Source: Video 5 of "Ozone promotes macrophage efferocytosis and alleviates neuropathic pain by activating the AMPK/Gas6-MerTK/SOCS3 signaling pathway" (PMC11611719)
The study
The authors use a mouse nerve-injury pain model and cultured mouse bone marrow-derived macrophages (BMDMs) to test whether medical ozone affects efferocytosis, the uptake of apoptotic cells by macrophages, and whether AMPK and the receptor MerTK are involved.

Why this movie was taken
It is one condition in a live-imaging set comparing treatments. The label in the frames reads "LPS+AICAR": BMDMs from wild-type mice stimulated with LPS (1 μg/ml, 6 h) as an inflammation model and given the AMPK activator AICAR (300 μM, 15 min pretreatment). The shared legend also mentions ozone, but this label does not, so ozone was probably not added here. Apoptotic mouse neutrophils (killed by UV) were labelled with BCECF (green) and added to the BMDMs. Single panel: grey transmitted-light-type image with green overlay. A white arrow is drawn on the frames; its target is not explained. Frame interval, duration and scale are not given.

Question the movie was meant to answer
How do LPS-stimulated macrophages treated with AICAR behave towards labelled apoptotic neutrophils over time?

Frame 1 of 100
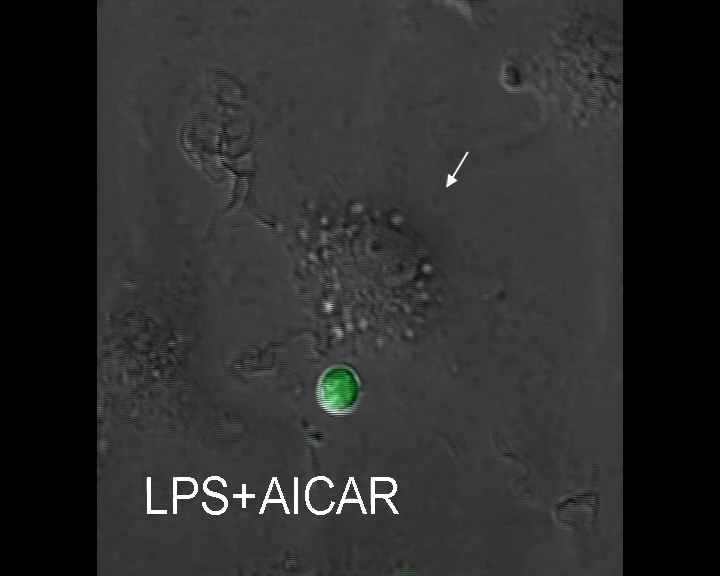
The system is a meal about to be cleared: a bone marrow-derived macrophage and one apoptotic neutrophil. Apoptotic cells expose phosphatidylserine, and in other work macrophages recognise it through receptors including MerTK, which binds it via the bridging molecules Gas6 and protein S. Rac-driven actin then builds a cup around the corpse, which closes into a phagosome that acidifies and fuses with lysosomes. Inflammation can blunt this, partly because ADAM17 sheds MerTK and the soluble piece competes for Gas6 (PMC5495389). The experiment asks how LPS-stimulated macrophages handle corpses when AICAR, converted in cells to the AMP mimic ZMP, activates AMPK. AICAR is not a clean AMPK switch: in other macrophage work it also raised corpse uptake through p38 MAPK, largely without AMPK (PMC4447456).

At the start, the central macrophage is spread flat, its granular body holding a smooth oval that is probably the nucleus, ringed by refractile vesicles that could be endosomes, lysosomes or lipid droplets. The neutrophil lies just outside this granular region, still round, sharply edged and filled with BCECF, so its membrane still holds the dye and it is probably at an early apoptotic stage. No cup or engulfment is visible. The macrophage's thin margin is hard to see, so the corpse may already touch or rest on it. BCECF dims as pH falls, so later fading could reflect phagosome acidification, but also leakage, bleaching or digestion.

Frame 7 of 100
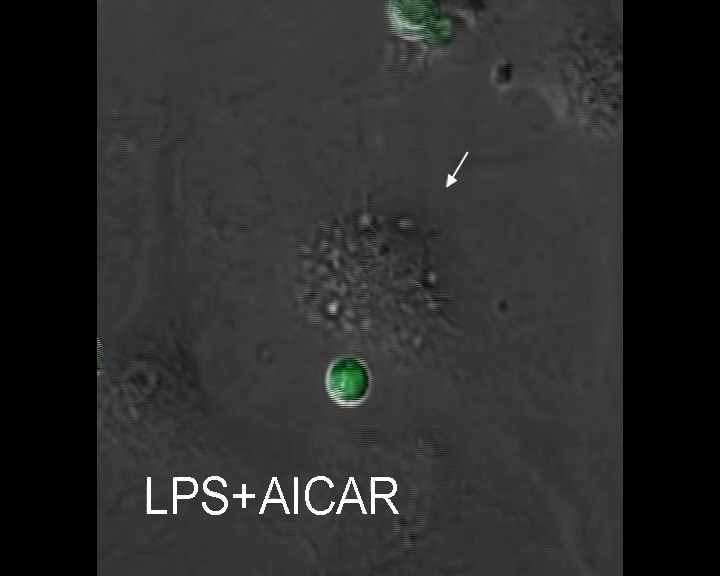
The central macrophage is reworking its surface actin while the corpse waits, apparently tethered but not eaten. The folds beyond its granular body, including one beside the corpse, crumple and vanish within the first few frames, and finer folds later flicker at its upper and right sides. These are probably Rac-driven membrane ruffles on a thin lamella, which would put the corpse on or against the macrophage rather than clear of it. A small round body stays where one ruffle had been, possibly a macropinosome formed as the ruffle closed. LPS promotes ruffling in other macrophage work, so this cannot be credited to AICAR.

The neutrophil moves slightly closer to the granular body, as it might if bound to a lamella whose actin flows inward, though passive rolling is possible. It remains round, with no cup and no lasting BCECF loss. A second labelled corpse with a smaller attached lobe, perhaps an apoptotic bleb, enters at the top, with folds now beneath it that hint at contact.

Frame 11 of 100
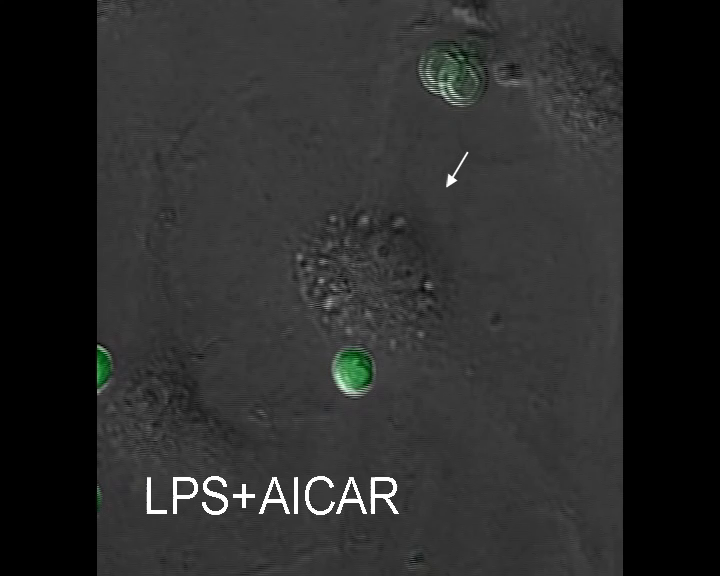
The central macrophage appears to be drawing its tethered corpse inward without yet swallowing it. The neutrophil has shifted by a fraction of its diameter, almost closing the gap to the granular body. Receptor-bound cargo riding inward actin flow would explain this slow, directed approach, though passive drift still fits. The corpse stays round and BCECF-filled, with no visible cup, so a closed, acidified phagosome is unlikely.

Looping ruffles flare on the macrophage's side away from the corpse, then subside, while others flicker far out. This suggests broad, thin lamellae constantly probing their surroundings, rather than a response focused on the corpse.

The upper neutrophil travels much faster, over more than one diameter, toward the neighbouring macrophage; it could be dragged by the adjacent folds or be loosely attached and drifting. Its doubled outline at the end probably reflects blended video frames, so its apparent dimming is uncertain. The smaller attached body is a separate matter: it travels beside the corpse for several frames with its own texture, then is partly hidden by it, as an apoptotic fragment or a second small corpse would. More corpses appear beside the lower-left macrophage.

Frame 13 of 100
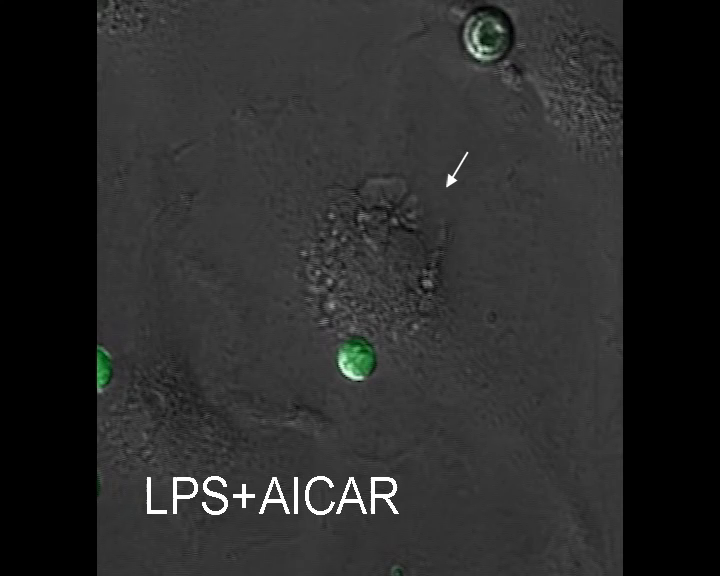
The central macrophage keeps its corpse at the edge of its granular body while throwing up a large dorsal-type ruffle at the opposite end. The ruffle starts as a faint arc and opens into a fan-shaped sheet with creases gathered at its base, as expected when branched actin lifts a thin lamella and the sheet folds back. Because it faces away from the cargo, it is more likely spontaneous probing or macropinocytosis than a phagocytic cup. A fold also thickens between the lower-left macrophage and the corpse, though which cell owns it is unclear.

The neutrophil creeps inward again and now abuts the granular region, which favours tethered transport over random drift. It is still round and BCECF-bright, with no cup visible.

The upper neutrophil moves on and is now a single round body with defocus rings, confirming that its doubling was frame blending. It probably sits above the focal plane, so its dimness need not mean dye loss, and it seems only loosely held.

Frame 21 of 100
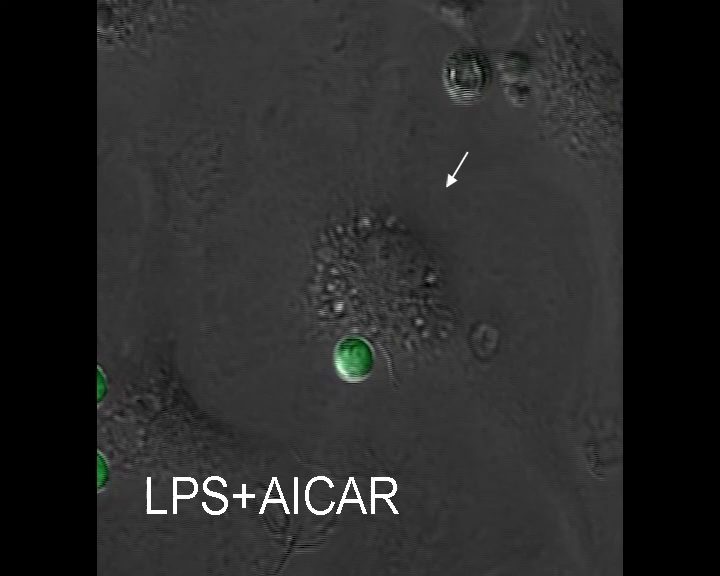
The central macrophage keeps renewing its surface actin in short-lived bursts while the corpse stays docked. The fan-shaped ruffle collapses within a frame or so. A branched fold then rises on the opposite shoulder and subsides, and later a closed ring appears on the lamella beyond the granular body. The ring is probably a circular ruffle or macropinocytic cup; it carries no BCECF, so nothing shows it contains a labelled corpse.

The docked neutrophil has nearly stopped advancing, as expected if inward flow has delivered it to the thicker cell body. A thin wavy fold now lies beside it, but does not wrap it, and the BCECF remains bright.

The upper neutrophil loses nearly all its BCECF within about three frames, while its refractile outline stays clear and the docked corpse keeps its signal. Without engulfment, that points to a membrane that has become leaky rather than to acidification. A smaller, faintly BCECF-positive body emerges from beside it and settles near a dye-free body at the neighbouring macrophage, so part of the labelled material may have left as an apoptotic fragment. The main corpse travels about one diameter away from the neighbour's side, toward the central macrophage. Its steady path fits capture on this cell's wide lamella, though drift is possible.

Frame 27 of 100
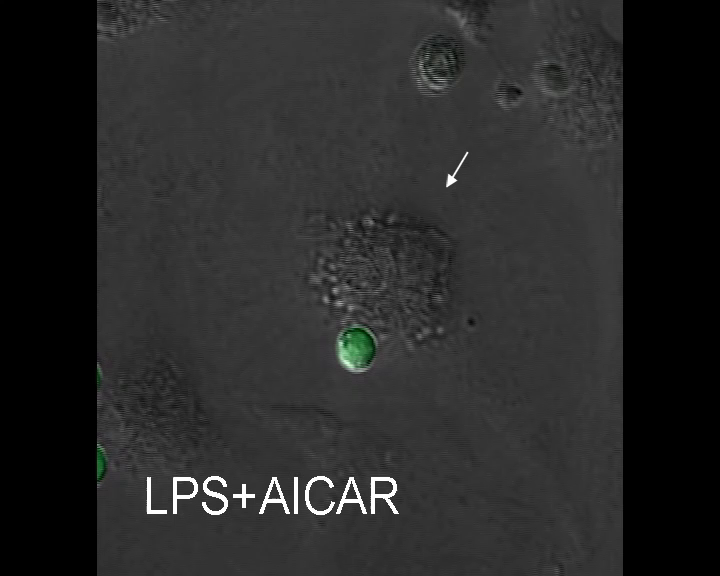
The central macrophage is drawing its docked corpse against the granular cell body, still without visibly swallowing it. A fold beside the corpse lengthens, buckles into a thick wavy ridge, then collapses within about a frame. A straight fold later flashes across the lamella on the corpse's other side and is gone by the next frame. Neither encloses the neutrophil, so both look like transient ruffles rather than a lasting cup.

After the ridge collapses, the corpse moves inward by about a quarter of its diameter and touches the granular edge, consistent with renewed actin-driven transport. It remains round and BCECF-bright, giving no sign of an acidified phagosome. The closed ring vanishes early; a dark dot appearing nearby later might be a shrunken macropinosome, but their link is unproven.

The upper neutrophil pauses, then turns away from the central macrophage, which weakens my earlier suggestion of capture there. The two small bodies beside it separate, one reaching the neighbouring macrophage's edge, so loose attachment or drift remains plausible.

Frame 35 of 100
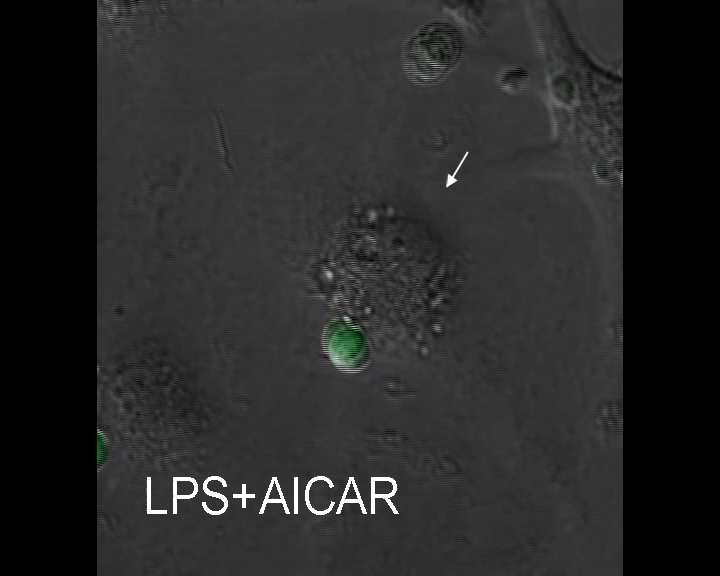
The central macrophage keeps its corpse docked without visibly swallowing it, while the cytoplasm beside it is reorganised. Creases rise on the shoulder next to the corpse and are gone within about two frames. The granular body then becomes rounder, its refractile vesicles shift, and small round vacuole-like structures become visible on the side away from the corpse. These could be macropinosomes maturing after the earlier ruffling, but none carries BCECF, so they are not evidence of uptake.

The neutrophil first eases slightly outward, so contact with the granular edge loosens. In the last frame its doubled outline, produced by frame blending, shows it leaving that place for one nearly half a diameter away, sideways along the edge and inward. So quick a step fits a tethered corpse that can pivot or be reeled in, and it is not a cup. The upper neutrophil also jumps in that frame, so a recording gap or a disturbance of the culture may contribute. The docked corpse remains clearly BCECF-positive. Short curls still flicker far out on the presumed lamella.

The upper-right neighbour changes most: its body thickens and its margin sharpens into bright, concave edges, probably through actomyosin contraction between adhesions. A small round body stays with that margin, suggesting attachment, though engulfment cannot be judged.

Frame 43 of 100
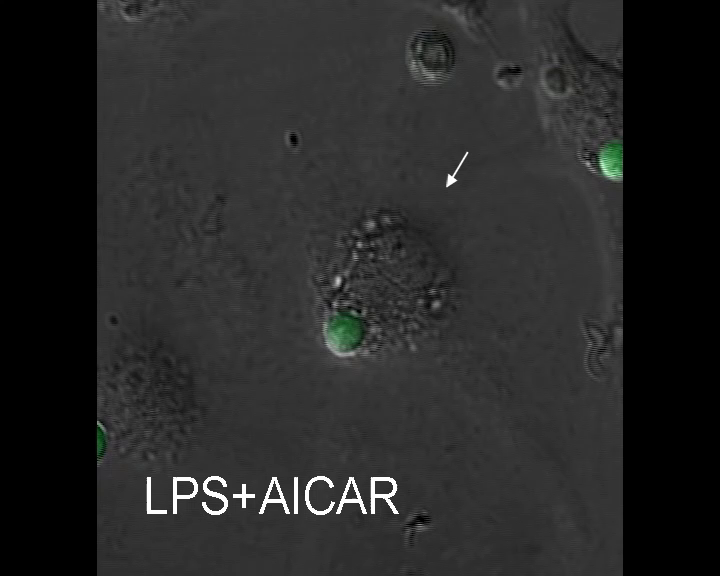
The central macrophage now draws its corpse into the edge of the granular body, which may be early engulfment, but closure is not shown. The neutrophil shifts inward by about a quarter of its diameter, mostly early on, then stays put with vesicles crowding its inner side. A crease and then a small ring appear where they meet and are soon gone, as a local ruffle or macropinocytic cup might; the ring holds no BCECF. The corpse stays round and labelled, so there is no clear sign of an acidified phagosome.

On the distant presumed lamella, a curl condenses into a dark dot that persists and creeps slightly toward the cell, possibly a macropinosome carried by inward flow. Other ruffles come and go.

A BCECF-bright corpse arrives against the upper-right neighbour, whose sharp concave margin fades, suggesting its earlier contraction has relaxed into spreading. The small round body at that margin remains, but whether it is inside is unclear. The dim upper neutrophil barely moves.

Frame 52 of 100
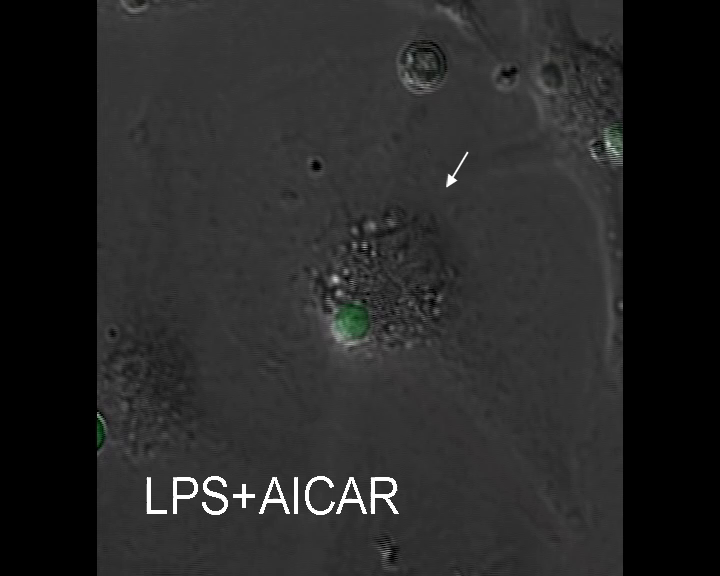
The central macrophage is probably taking its corpse into the thicker cell body, the strongest hint of engulfment so far. The neutrophil moves steadily inward by about a third of its diameter, until vesicle-rich cytoplasm flanks it on both sides. Its crisp outer rim softens and its labelled outline looks slightly smaller, as might happen if macrophage membrane were covering it, though it could also be riding on top or shifting focus. It keeps most of its BCECF signal, so strong acidification or digestion is not evident.

The dark dot on the presumed lamella travels toward the cell body by most of a corpse diameter, supporting a macropinosome or attached particle carried by inward flow. Loops flare briefly on the macrophage's far shoulder.

The upper-right neighbour's concave margin sharpens again, suggesting renewed tension. Its corpse loses most of its BCECF within two frames while still largely in view, and its smooth fill becomes mottled but its size and shape do not change. The other labelled corpses keep their signal, so this is probably dye escaping through a ruptured or newly permeable membrane, as in secondary necrosis; phagosome acidification would need an uptake that is not seen. The upper neutrophil creeps slightly toward the central cell, still dim.

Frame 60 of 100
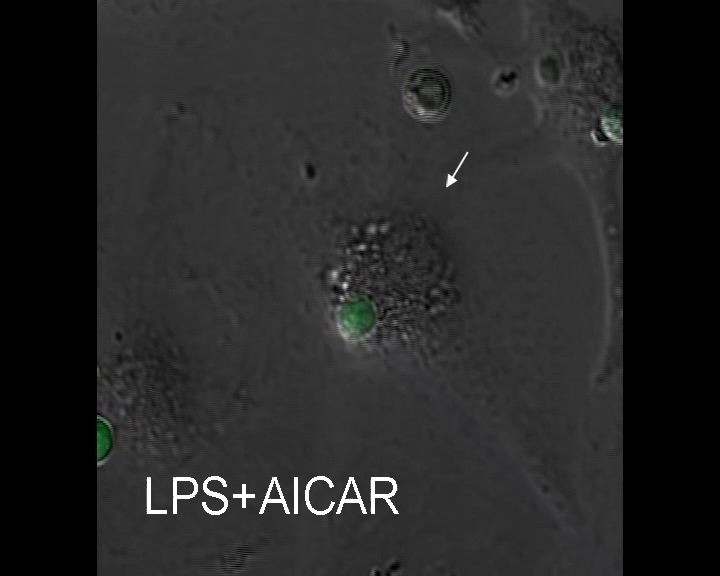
The central macrophage keeps its first corpse embedded at the edge of the granular body and may be hauling in a second one. The docked neutrophil shifts inward by only about a sixth of its diameter, and its outer rim is still refractile. Partial or stalled engulfment therefore fits as well as a closed phagosome. Its BCECF is still obvious but has been sinking gradually, to roughly half its early brightness, while the lower-left corpse, of which only the edge is in view, looks about as bright as it did some thirty frames ago. Slow dye leakage or slow acidification could cause this; bleaching alone would be expected to dim both.

The dim upper neutrophil travels toward this cell by about half its diameter, and a ring-like fold, then a wavy one, rises behind it. This revives the idea of capture on a wide lamella whose actin flows inward, though drift remains possible. The dark dot, by contrast, advances very little. Short-lived folds and a ring elsewhere suggest that ruffling continues without a corpse.

Beside the upper-right neighbour, the labelled corpse returns further into view, dim and mottled. It moves together with a small refractile body, suggesting they are attached, but uptake remains unproven.

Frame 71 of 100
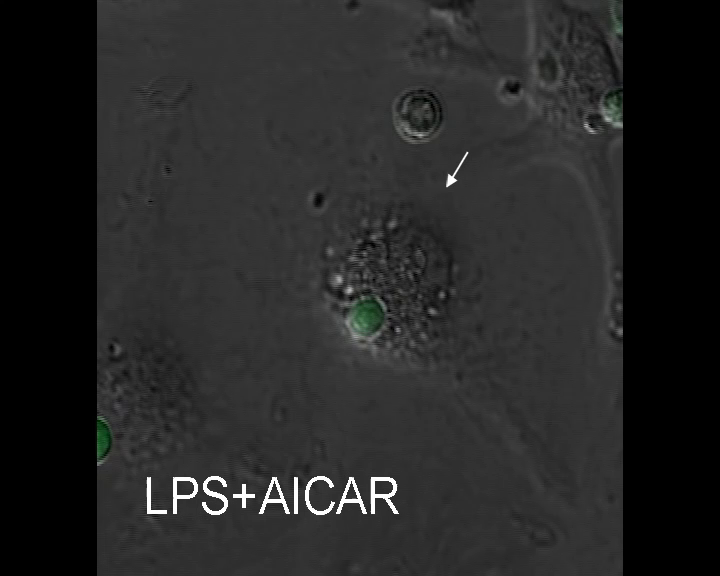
The central macrophage appears to be gathering cargo from several sides at once. The docked corpse moves inward by roughly a quarter of its diameter, the dim upper neutrophil approaches by about half its own after a brief early retreat, and the dark dot resumes its travel, covering most of a corpse diameter. Convergence on one cell body from different directions is hard to explain by drift and supports inward actin flow across a wide lamella.

The docked corpse now has vesicle-rich cytoplasm around more of its edge, which strengthens the case for engulfment. Yet it keeps a bright rim and its BCECF, so closure is unproven and strong acidification or digestion is not evident.

Behind the upper neutrophil, a ruffle changes from ring to elongated loop to wavy fold, then disappears. It never encloses the corpse, so it is probably local lamellar activity, not a phagocytic cup.

The upper-right neighbour's margin sharpens again, and another labelled corpse enters beside it; uptake there cannot be judged.

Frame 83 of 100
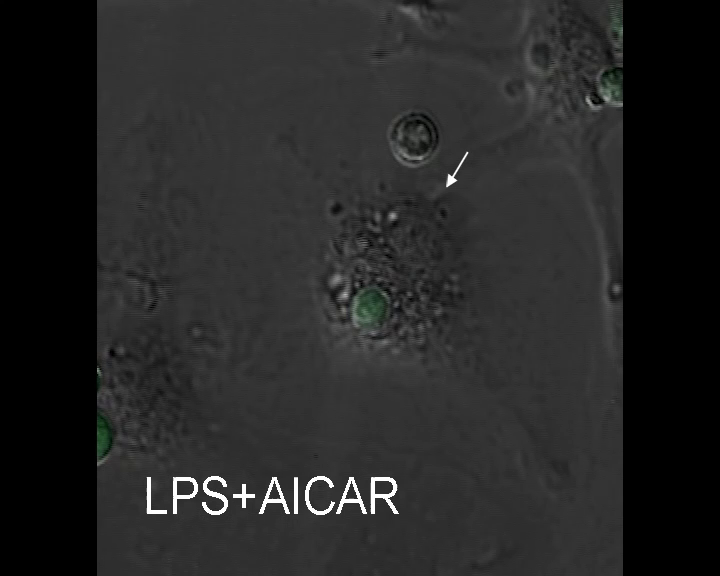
The central macrophage now probably has its first corpse largely within the granular body, the best case for engulfment so far. The neutrophil stays put for most of the interval, then moves inward by about a quarter of its diameter at the end, as its bright rim fades and vesicle-rich cytoplasm surrounds it. Loss of the refractile edge fits enclosure by macrophage membrane, but other bodies change contrast at the same time, so a focus shift could contribute. BCECF holds until this final movement, then drops by about a quarter in two frames. That could be the start of acidification in a closing phagosome, or dye leakage, or again focus.

The granular region loses its crisp boundary and extends toward the upper neutrophil, perhaps by spreading, while that corpse advances about half its diameter. The original dark dot reaches the granular edge, and a new one appears near the arrow tip and travels inward too, strengthening the case for inward actin flow.

Beside the upper-right neighbour, a dark round unlabelled body pales over about three frames to a faint ring of the same size and in the same place. The small refractile body nearby stays sharp, so this is probably a dead cell or fragment lysing to a ghost rather than uptake or refocusing. The BCECF-positive corpse there still moves with its small attached body.

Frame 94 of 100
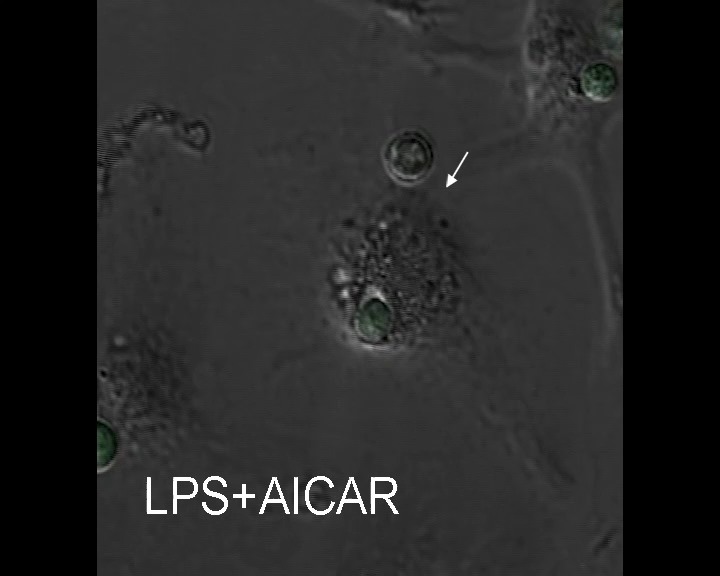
The central macrophage now holds its first corpse in what may be a phagosome, and the corpse itself is changing. After one more small step inward, a refractile crescent forms on its inner side and strengthens over many frames, becoming peaked, while the neutrophil turns darker and slightly oval. Its BCECF fades continuously to about half its level at frame 83. A corpse shrinking inside its phagosome, with fluid space around it and falling pH, would explain these together; so gradual a crescent is hard to credit to refocusing alone. The lower-left corpse also loses about half its BCECF, but in a single step over two frames, and then holds steady, while the already dim upper-right corpse hardly changes. Shared bleaching or lamp dimming is therefore a poor explanation, although dye leakage from the docked corpse is not excluded. The corpse slips back outward by about a third of its diameter, so inward transport is not one-way.

The upper neutrophil comes closer by nearly half its diameter, mostly early, then slows near the granular edge; the original dark dot merges with that edge.

Between the central and lower-left macrophages, a broad arc collapses into a looping ruffle, which condenses into a ring that drifts away from the central cell and fades, before a longer folded ridge rises. That direction suggests this lamella belongs to the lower-left cell or one out of view, so I may have credited the central cell with too much of the distant ruffling.

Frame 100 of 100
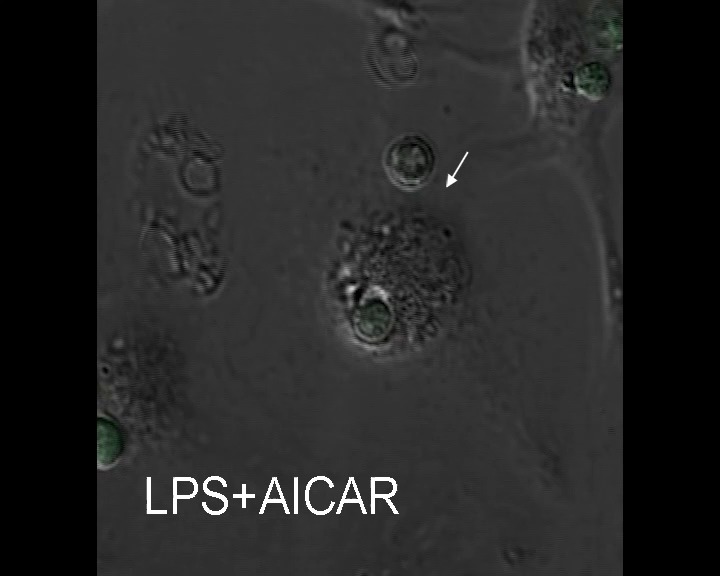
The central macrophage ends the movie holding its first corpse in a probable, but unproven, phagosome. The refractile crescent on the corpse's inner side persists and a dark gap opens beside it, so a fluid space or neighbouring vacuole is likelier than momentary refocusing. The corpse looks rounder again with a clearer rim, which weakens my suggestion of shrinkage, but its BCECF keeps falling, to about a tenth of its starting signal, while the lower-left corpse holds steady. That loss fits a corpse acidifying or breaking down inside the macrophage, though leakage could do the same. The upper neutrophil barely advances and remains outside the granular body.

Surface actin stays active elsewhere. Between the central and lower-left macrophages, the ridge breaks up, a faint arc spreads, and a ring and clustered folds form; these are probably ruffles and macropinocytic cups, with the owner still unclear. Another fold condenses into rings near the top. None contains BCECF.

The corpses at both neighbours shift slightly inward, the upper-right one with its small attached body. Tethering and slow uptake seem evident. In the companion LPS-only movie a docked corpse is still outside and brightly labelled at the end, so the contrast runs as expected for AICAR, but it rests on one followed macrophage per condition.

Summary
Macrophages clear apoptotic cells by binding exposed phosphatidylserine, moving the corpse on actin and enclosing it in a phagosome. Here the central macrophage follows at least the early steps. At frame 1 its neutrophil is round, BCECF-bright and outside the granular body. By frame 13 it abuts the body's edge, by frame 43 it is partly embedded, and by frames 71-83 vesicle-rich cytoplasm surrounds most of it. The net path is nearly two corpse diameters, with pauses, a sudden step at frames 34-36 and a backward slip between frames 85 and 94. By frame 100 the corpse lies beside a refractile crescent and dark gap, probably in a phagosome.

The docked corpse loses BCECF slowly, to about half by frame 60 and a third by frame 81, then faster, to about a tenth by the end. The lower-left corpse loses less, mostly in one step at frames 83-85. A dim upper neutrophil approaches from about frame 52 but remains outside. Ruffles come and go throughout, mostly away from the corpses, and no encircling cup is seen. Frame timing is unknown, so no rates follow.

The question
LPS-stimulated macrophages given AICAR hold apoptotic neutrophils, and the central one draws its corpse into the cell body and probably engulfs it slowly. Approach and docking are clear in frames 1-43; embedding is supported by frames 52, 71 and 83, and a possible phagosome by frames 86-100. The companion movies support this reading. In saline, a corpse is drawn into the macrophage, stays bright until about frame 69, then fades within about ten frames and gains a similar refractile crescent. With LPS alone, the followed corpse touches its macrophage for all 90 frames without entering or dimming. AICAR therefore goes with uptake where LPS alone does not, but only one macrophage is followed in each. Closure is unproven because a corpse lying on top could look similar. BCECF loss is not proof either: in the LPS+Ozone movie an uningested corpse empties within about four frames. Digestion is not shown. Nothing here reports AMPK or MerTK activity, and AICAR can also raise corpse uptake through p38 MAPK largely without AMPK (PMC4447456).

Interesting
First, cargo converges: the docked corpse, upper neutrophil and dark dots approach the central cell body from different sides. This could mean retrograde actin flow across a wide lamella carries bound cargo. I am moderately confident. Image LifeAct and a membrane dye with inert beads, then inhibit Arp2/3 or myosin II.

Second, ruffles and rings keep forming away from corpses, including frames 13 and 100. They may be macropinocytosis competing with engulfment for actin and membrane. Ruffling is clear; macropinosome closure and competition are guesses, and in other work LPS reduced macropinosome formation in these macrophages (PMC2576169). Add fluid-phase dextran and compare uptake with and without LPS, AICAR and corpses.

Third, corpses lose BCECF in two ways. The upper neutrophil (frames 13-16) and the upper-right corpse (frames 45-47) empty within two or three frames without visible uptake, while the docked corpse fades over tens of frames. The abrupt losses are probably membrane rupture in secondary necrosis, so a dye-loss assay could count leaky corpses as eaten, and a bright-cell count could miss them. I am fairly confident that the losses are abrupt, less so about the cause. Test with propidium iodide, annexin V and a pH-insensitive covalent dye, scoring uptake by corpse stage.

